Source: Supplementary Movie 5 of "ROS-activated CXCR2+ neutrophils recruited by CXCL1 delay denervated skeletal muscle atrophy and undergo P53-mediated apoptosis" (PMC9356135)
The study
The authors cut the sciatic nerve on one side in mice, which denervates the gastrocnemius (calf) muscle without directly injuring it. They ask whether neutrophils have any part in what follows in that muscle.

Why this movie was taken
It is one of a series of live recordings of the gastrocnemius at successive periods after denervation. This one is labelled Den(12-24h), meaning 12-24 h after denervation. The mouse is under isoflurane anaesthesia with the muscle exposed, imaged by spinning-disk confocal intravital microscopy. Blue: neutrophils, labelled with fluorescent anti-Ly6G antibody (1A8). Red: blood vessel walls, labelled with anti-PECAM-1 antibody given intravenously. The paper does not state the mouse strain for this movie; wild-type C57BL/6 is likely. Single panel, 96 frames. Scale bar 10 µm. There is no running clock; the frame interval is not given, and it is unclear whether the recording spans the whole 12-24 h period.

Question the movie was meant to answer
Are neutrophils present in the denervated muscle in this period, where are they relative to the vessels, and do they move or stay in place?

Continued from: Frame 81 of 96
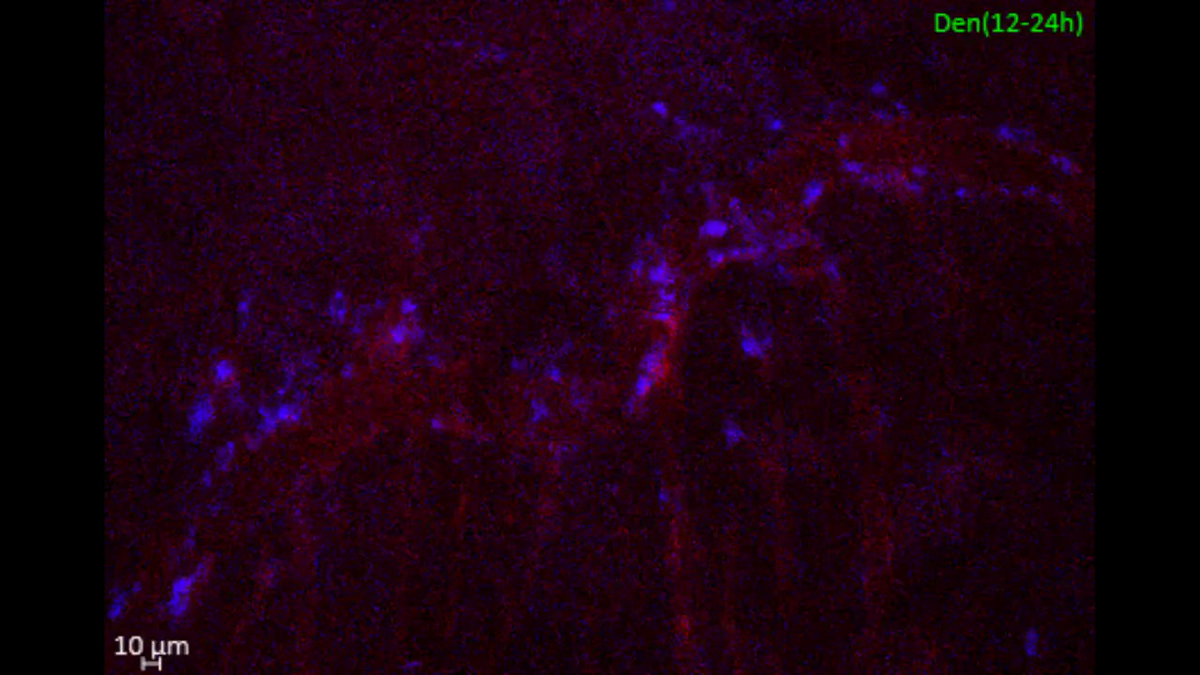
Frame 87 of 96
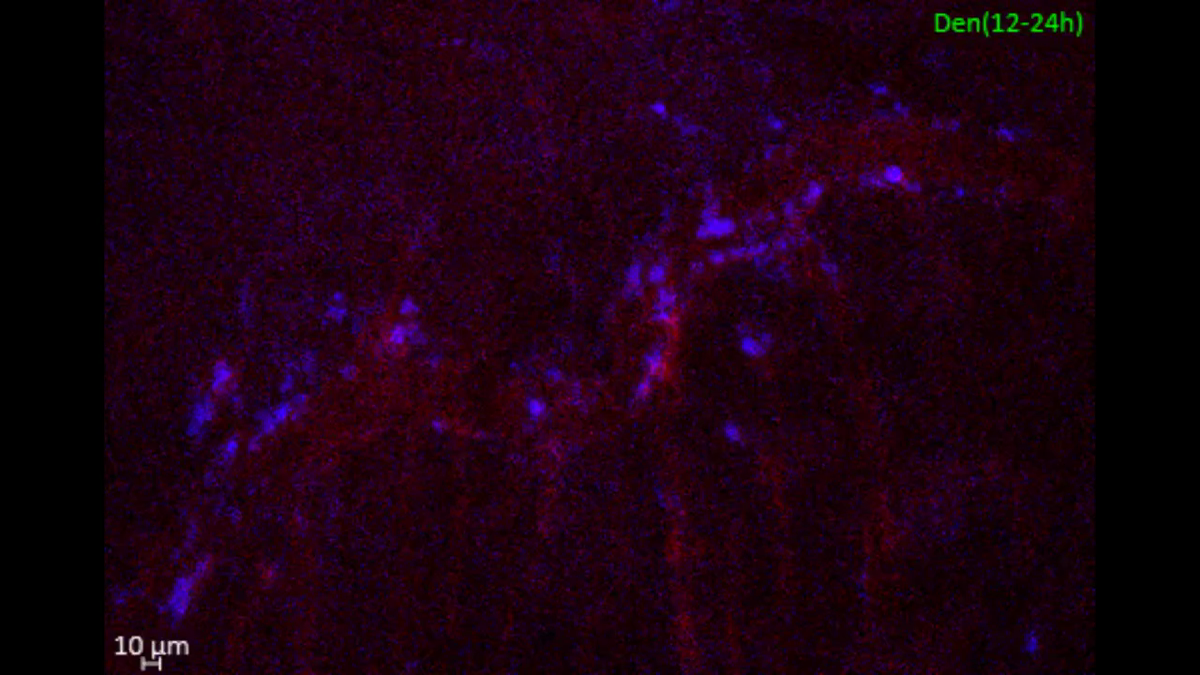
Neutrophils keep arriving at the inner bend along the vessel's inner wall. A bright Ly6G-positive body appears on the segment beyond the bend and shifts about 10 µm toward it in one frame. Bodies then show up beside the anchored cell just past the bend. Two of these continue past it in steps of roughly 10-20 µm toward the flattened, held neutrophil above the "long cell". By the end that cell is broader with an upward bulge, so one visitor has probably made contact, though the held cell may have extended itself. A fresh bright body now occupies the starting place, so the route is being reused.

On the outer side of the chain's top, a body settles at frame 85 and shifts little over the next frames. Earlier cells rested at this same spot for a few frames and then left, so another pause is likelier than integrin-mediated arrest, and it is already dimmer.

The long row and both isolated cells persist, the upper one changing from forked to rounder. No wall crossing is resolved.

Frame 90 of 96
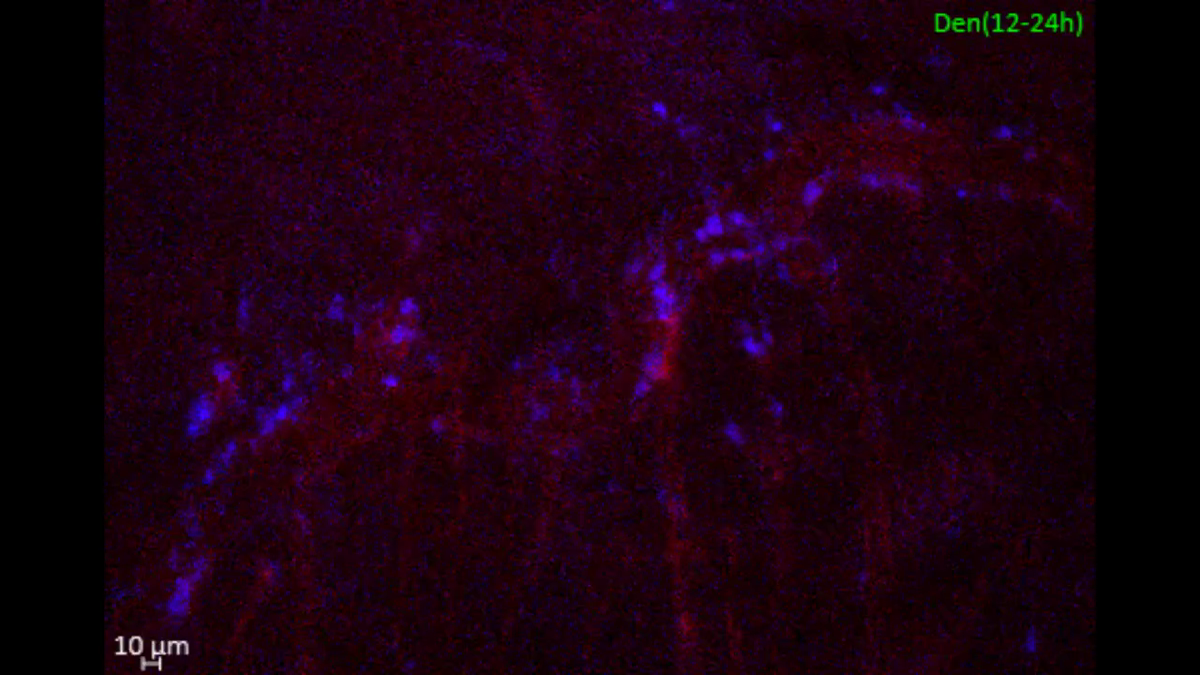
Neutrophils now show how the inner bend passes cells on: its held neutrophil appears to stay while a visitor lets go and moves into the vertical chain. The broad, bulging body above the long row becomes more compact, and a smaller Ly6G-positive body appears about 20 µm away on the chain side. A similar body then sits at the top of the chain, and next the brightness builds lower in the chain, each step about 15 µm. Behind it, another body rounds the anchored cell in steps of about 20 µm and ends beside the held neutrophil. These similar steps in one direction fit slow rolling through weak, renewing bonds, although identities are inferred.

The bright body at the dip lets go and runs on along the venule toward the far-end cluster, about 75 µm in three steps of 20-30 µm, so the dip holds cells only briefly. The body on the outer side of the chain's top fades.

Both isolated cells stay, the upper becoming forked again, which fits continued remodelling in place. No wall crossing is resolved.

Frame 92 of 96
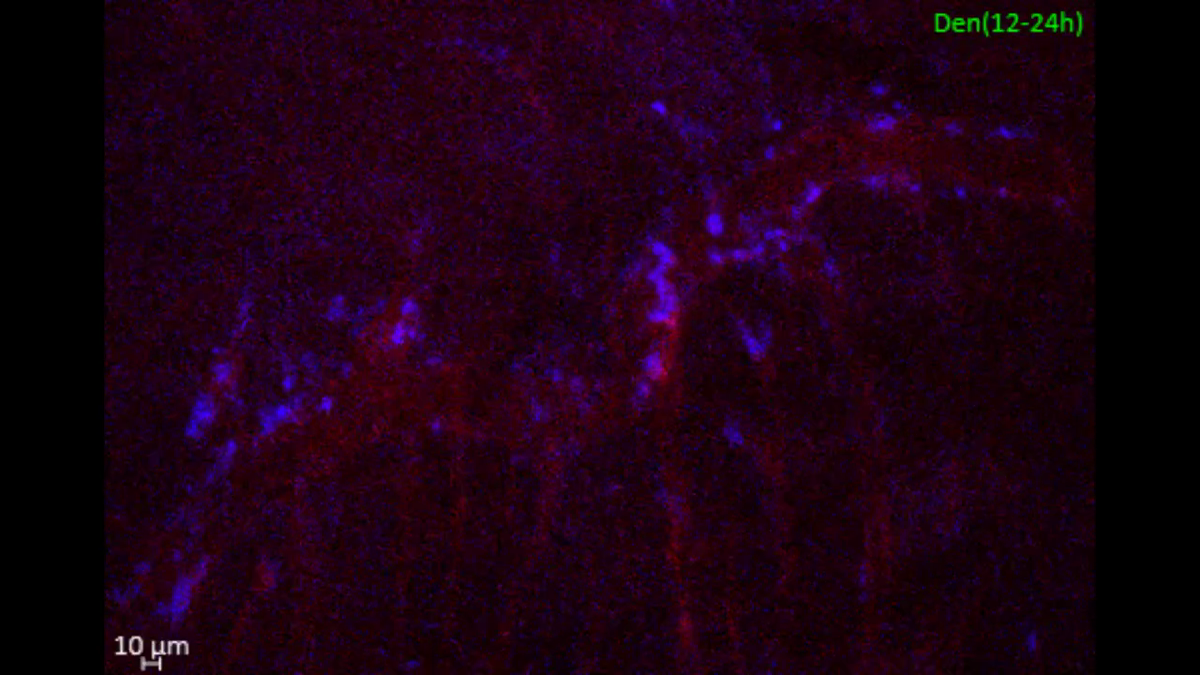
Neutrophils let go of the inner bend and load into the vertical chain, leaving one firmly held cell behind. The broad, lobed group above the long row drops to a single compact oval body within one frame. The top of the chain then gains about one cell, until its upper part forms an almost continuous beaded line. One or two visitors probably crossed that gap of roughly 30 µm, though none was caught between. Another body is now just past the anchored cell beyond the bend, so the supply continues.

Well past the dip, the Ly6G-positive body that had just left it advances toward the far-end cluster in two more steps of 15-20 µm, ending beside it. Its direction and pace match those near the bend, which fits slow rolling driven by a shared flow better than cells crawling independently.

The upper isolated cell extends one arm of its fork while staying in place, and the lower one holds. No wall crossing is resolved.

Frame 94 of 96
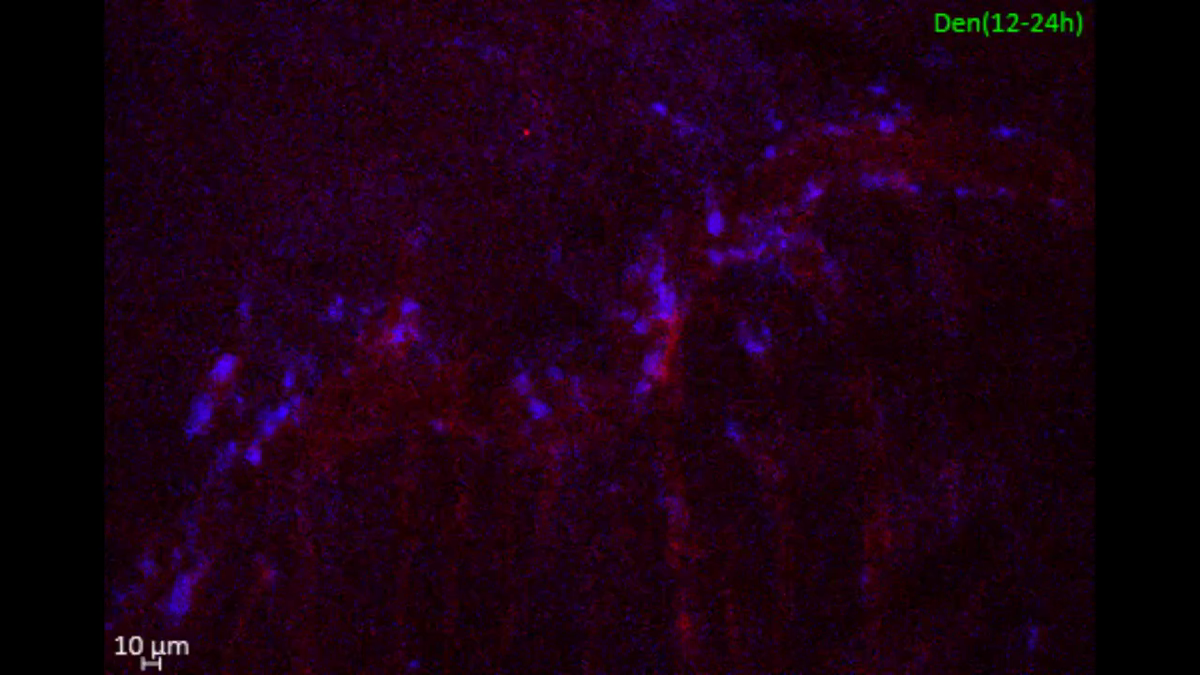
Neutrophils clear from the top of the vertical chain as quickly as they loaded, so that build-up was another pause. The continuous beaded line breaks into separate bodies, several on its outer side, and one of these next appears about 15-20 µm farther down the chain while the top thins. At the dip, two Ly6G-positive bodies brighten and then both sit about 20 µm nearer the far-end cluster, still close together. The neutrophil that had reached that cluster does not lodge; it passes along the cluster's edge in two steps of about 20-25 µm.

Similar steps in the same overall direction at three sites favour flow-driven rolling along one venule, though identities are inferred. On the adjoining far-end branch, a resident body brightens and looks larger, by reshaping, focus or a brief arrival.

The compact neutrophil on the inner bend holds. A thin extension points from it toward the outer wall, where weak Ly6G signal was already present. Membrane tethers form behind rolling neutrophils (PMC4928115), and the upstream side here is the bend, so a tail, or an unrelated neighbour, is likelier. The upper isolated cell rounds in place, and no wall crossing is resolved.

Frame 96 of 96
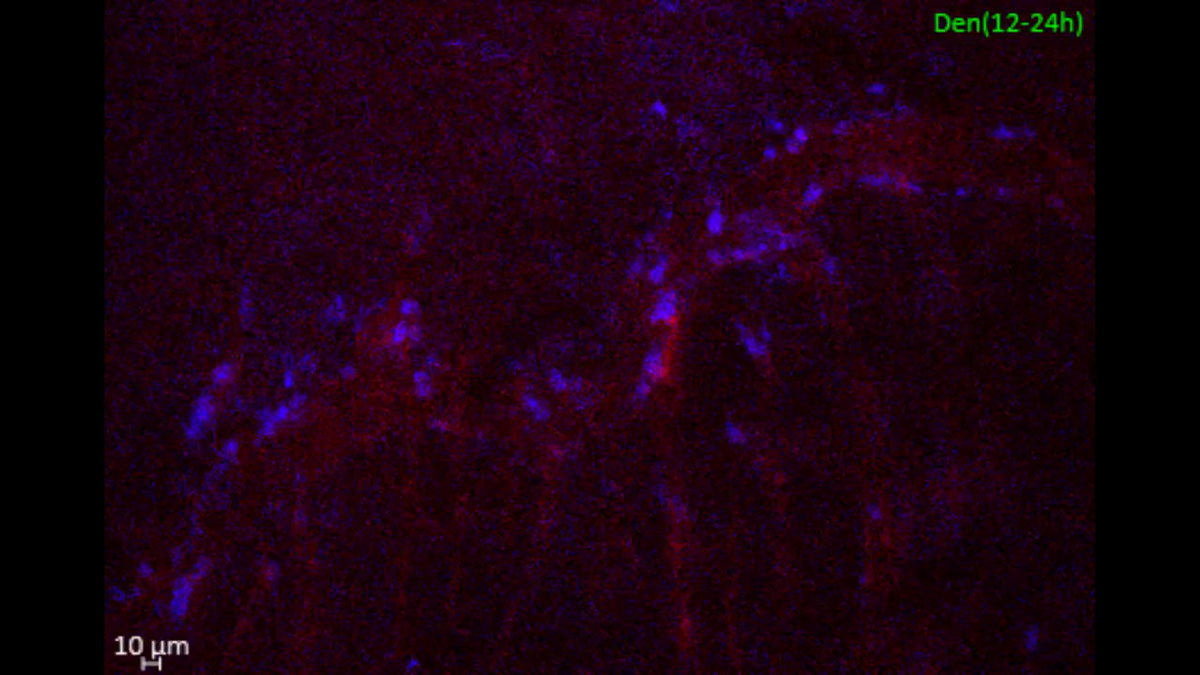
Neutrophils end the movie as they have behaved throughout, most moving ones pausing and passing on while a stable minority holds. On the outer wall above the inner bend, a Ly6G-positive body advances in two steps of about 10 µm toward the chain, ending beside a neighbour; this fits slow rolling or crawling. The chain's outer-side body leaves, and its upper part separates into distinct cells. A fresh pair appears on the venule between the dip and the far-end cluster, probably carried from the dip, while the cell passing that cluster departs. The far-end branch body returns to its earlier size and brightness but keeps its place, so its enlargement was brief.

The compact cell on the bend keeps its hold as its faint extension dims, the long row stays, and the upper isolated cell forks again in place. Neutrophils are thus present and vessel-associated, some moving and some arrested. No wall crossing is resolved, and without a sham, denervation cannot be isolated as the cause.

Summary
Neutrophils are in dynamic exchange with the venule wall of this denervated muscle: some bind firmly, while others pause and move on. At frame 1 dozens of Ly6G-positive bodies already line the winding venule. From frame 1 to 96 the bright cell beyond the bend, the long row on the inner bend, most of the far-end cluster and two isolated cells keep their sites. Around them, others travel one way, from beyond the bend through the chain and dip to the far-end cluster. They use the inner wall (frames 1-6, 40-47, 58-61 and 67-90) and the outer wall (frames 34-69 and 94-96), typically moving about 10-20 µm per frame. Bodies gather at the dip by frame 19 and disperse by 28. At least two sites gain a lasting cell: a PECAM-1-rich patch past the dip from about frame 27, and the inner bend from about frame 72. Visitors at the bend mostly leave for the chain (frames 78-80 and 88-90).

Elsewhere, selectins support rolling and β2 integrins support arrest, which could explain these behaviours, but neither was labelled. Frame numbers are the only timing available.

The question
The movie largely answers the question. Neutrophils are clearly present at 12-24 h (frames 1-96), mostly on or beside the PECAM-1-lined venule. They both stay and move. Frames 1, 33, 61, 90 and 96 show the persistent cells; single cells followed over several frames (1-6, 40-47, 49-56 and 87-94) are the best evidence of movement. The shared direction suggests transport by flow and favours rolling, but speed is unknown, so crawling along the flow cannot be excluded.

Weak vessel signal and a single plane leave luminal, wall-embedded and extravascular positions uncertain. No wall crossing is resolved, but that does not exclude it. The study's 0-2 h recording shows few distinct neutrophils in its vessel, and its 6-12 h recording of what looks like the same vessel shows many, so build-up probably began before this movie. Without a sham, denervation cannot be separated from surgery or repeated imaging as the cause.

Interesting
First, neutrophils repeatedly pause at the dip, inner bend and outer side of the chain top. Curvature or branching may lower shear or concentrate adhesion molecules there. Reuse of these sites is fairly sure, the cause speculative. Fast imaging with flow tracers and ICAM-1 or P-selectin labelling, then blocking antibodies, would test it.

Second, the upper isolated cell changes between compact, elongated and forked shapes while its centre shifts only a few micrometres (frames 28-96). Averaging the frames reveals faint PECAM-1-lined streaks leading to both isolated cells, so they may sit in or beside capillaries rather than free in the tissue. Reshaping is moderately sure, location still unproven. Z-stacks with a plasma dextran and basement-membrane label would place them.

Third, visible traffic does not produce an obvious lasting build-up within the movie: the number of Ly6G-positive spots varies by only about 10% across it. Arrivals may roughly balance departures, so neutrophils could survey the vessel more than infiltrate. Confidence is low, because out-of-plane cells are not counted. Photoconverting neutrophils and measuring dwell times and tissue entry, against sham-operated muscle, would test it.

